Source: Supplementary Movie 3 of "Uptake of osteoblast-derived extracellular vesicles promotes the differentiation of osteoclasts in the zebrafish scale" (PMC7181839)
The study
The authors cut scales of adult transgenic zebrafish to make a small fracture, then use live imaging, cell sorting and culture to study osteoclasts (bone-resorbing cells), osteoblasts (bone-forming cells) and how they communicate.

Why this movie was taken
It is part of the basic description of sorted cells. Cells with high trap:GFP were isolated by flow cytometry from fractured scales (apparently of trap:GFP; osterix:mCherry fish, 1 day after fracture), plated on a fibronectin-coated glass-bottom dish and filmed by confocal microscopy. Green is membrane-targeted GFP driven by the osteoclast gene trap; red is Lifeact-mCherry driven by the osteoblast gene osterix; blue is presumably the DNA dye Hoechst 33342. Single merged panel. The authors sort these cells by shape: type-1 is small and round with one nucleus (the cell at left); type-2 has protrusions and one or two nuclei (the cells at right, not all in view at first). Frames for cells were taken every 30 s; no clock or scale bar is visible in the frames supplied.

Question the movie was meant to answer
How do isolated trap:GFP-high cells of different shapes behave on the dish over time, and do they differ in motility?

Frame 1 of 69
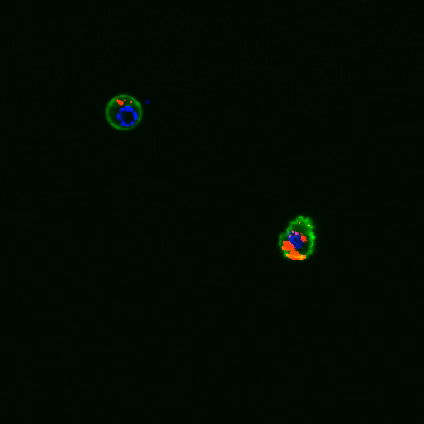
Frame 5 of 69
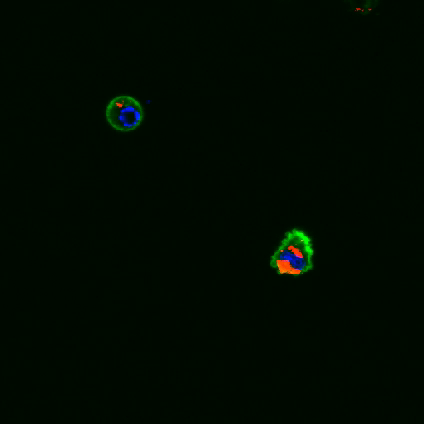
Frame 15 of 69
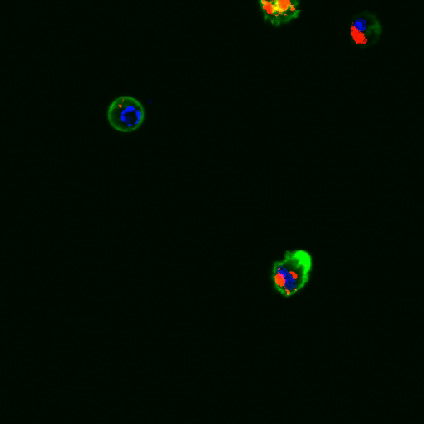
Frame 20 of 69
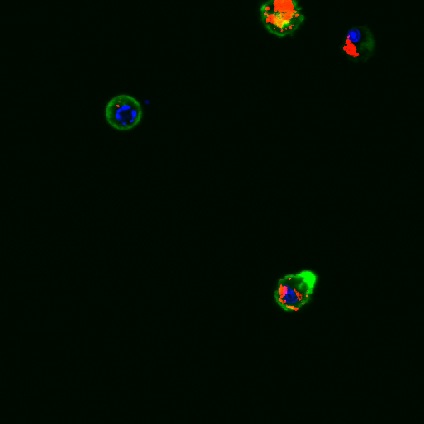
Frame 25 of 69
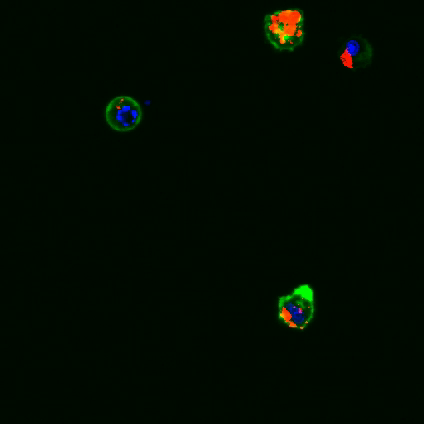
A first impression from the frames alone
The type-1 nucleus goes from a clumped DNA ring to a solid pellet, resembling the ring-to-collapse order of apoptotic condensation. Seen: the DNA starts as a beaded peripheral ring with an empty centre (frames 1-18). The gap fills at about frames 25-37, the DNA is a solid bright mass by about frames 39-49, and it then shrinks to a small compact body (frames 58-68). The GFP rim keeps its diameter throughout. Established knowledge: in other cells apoptotic chromatin can pass through peripheral ring, beaded and collapsed stages, and DNA-dye loading or illumination can stress cells. Inference: the only type-1 cell, which stands for the non-motile class, may be dying, so its stillness may reflect viability rather than a cell type. The absence of blebs and the intact rim argue against an advanced stage.

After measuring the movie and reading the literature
The "non-moving" osteoclast's nucleus collapses during filming
In the movie used to show that round bone-eating cells do not crawl, the DNA of the one round cell filmed changes from a hollow beaded ring to a small solid lump within minutes, so this cell may be dying, although no test of cell death was made and a shift of focus is not fully excluded.

No test of cell death exists for this cell: no caspase or annexin signal, no z-stack, no second type-1 cell. What follows is seen in 1 of 1 type-1 cell; its cause is inferred.

Osteoclasts sorted from fractured zebrafish scales were classed by shape, and this movie shows a round type-1 cell staying put while type-2 cells crawl. The round cell's nucleus begins as a hollow beaded ring of DNA, breaks into clumps, fills from one side and ends as a solid lump. DNA area over convex hull rises from about 0.6 to 0.95, centre brightness goes from 0 to saturation, and hull area falls from 356 to about 190 px. Only 29 frames are distinct, about 14 min at 30 s each; filling takes about 4. The outline stays 38.9 to 38.3 px, without blebs. None of 4 comparison nuclear regions does this: two type-2 cells here and two cells in Movie 4, whose hulls change 3-4% end to end.

Some measurements count against a true collapse. The clipped in-plane DNA sum rises, then returns to its start. The GFP-free lumen shrinks, red specks vanish and neighbouring nuclei vary in section. A simulated hollow shell also fills and shrinks when cut 8-9 px off centre. Yet that model predicts dimming, symmetrical filling and, from an equatorial start, a rim of 34-35 px; none is seen. Focus or rotation is disfavoured at about 22%. Mitosis, which the first reader missed, fits the time scale but not the compact end shape without plate or separation; about 10%.

Apoptosis-like collapse is the best reading, about 60%, from form alone. Enzyme digestion, sorting and Hoechst are plausible stresses (toxicity in other lines), but which one acts, if any, is untested, and condensation can be reversible.

The paper reports only immobility; I found no mention of the nuclear change in Fig 2, its legend or the supplements searched. The pictured type-1 cell in Fig 2e has a compact nucleus resembling this cell's end state, but one picture cannot speak for 22 of 50 cells, and compactness alone does not mean death. Nuclear collapse is ordinary biology. What is left is a caution about one cell: its stillness may reflect poor health. Annexin V, a caspase reporter and z-stacks on many type-1 cells, with and without Hoechst, would decide.

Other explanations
1) Focus drift or rotation of a hollow nucleus: about 22%. FOR: a simulated shell fills and shrinks with an 8-9 px axial shift; lumen, outline and red specks change late; sections of neighbouring nuclei vary; the in-plane DNA sum falls after frame 41. AGAINST: from an equatorial start the rim should fall to 34-35 px (38.3 seen); the model predicts dimming and concentric filling, while brightening and side-first filling are seen; an edge-on torus should keep its 21-22 px long axis (about 18 seen). A path from below to above the cell equator could hide the rim change, and clipping weakens the brightness argument: disfavoured, not excluded. 
2) Mitosis (chromosome ring to plate): about 10%. FOR: round cell, no blebs; in a published human-cell example rosette at 3-4 min and plate at 24 min after envelope breakdown; DNA offset from cell centre falls from 5.0 to 0.9-3.1 px late. AGAINST: end body aspect ratio about 1.35, no plate, no separation; the Fig 2e type-1 cell has a similar smooth pellet. No spindle or mitotic marker exists. 
3) Reversible condensation or nuclear remodelling in a living cell: about 8%. Condensation reversed after stress removal in neuronal lines. The movie ends too soon to test this. 
4) Bleaching, gain or splicing: negligible; only this nucleus brightens.

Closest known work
Nearest opened: PMC7181839 (source): same cell, reports only immobility. Nearest opened for the process: PMC10329692 (passages): live Hoechst imaging of stress-induced nuclear condensation, reversible before cytochrome c release; neuronal lines, no ring-to-pellet sequence seen in the passages read. PMC11468280 (passages): Hoechst toxicity at common doses; other cells. PMC5832872 (passages): prometaphase rosette to plate; used for the mitosis rival. Abstract only: PMC2713420 (nuclear events of apoptosis), PMC3599614 (Hoechst/SYTO 13 death imaging), PMC7938889 (osteoclast recycling). The three-stage ring/necklace/collapse description is recalled from memory; checks found no open copy, so it is a lead. Left as new: only that the single type-1 cell in this motility movie changes its nucleus this way, which the paper does not mention.

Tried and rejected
Display gain or bleaching (speck and other nuclei do not follow). Blebbing or outline shrinkage: not found. DNA conservation: clipping prevents a test, and the clipped sum rises then falls back. GFP-free lumen as an independent nuclear outline: includes non-nuclear cytoplasm, not decisive. Nuclear envelope or spindle from GFP: not resolvable after compression. Repeat in another type-1 cell: none available. Class-wide claim about 22 of 50 type-1 cells in the earlier draft: withdrawn. Earlier statement that Movie 4 hull change was under 7%: corrected to -3% and -4% end to end, range about 5% and 9%.

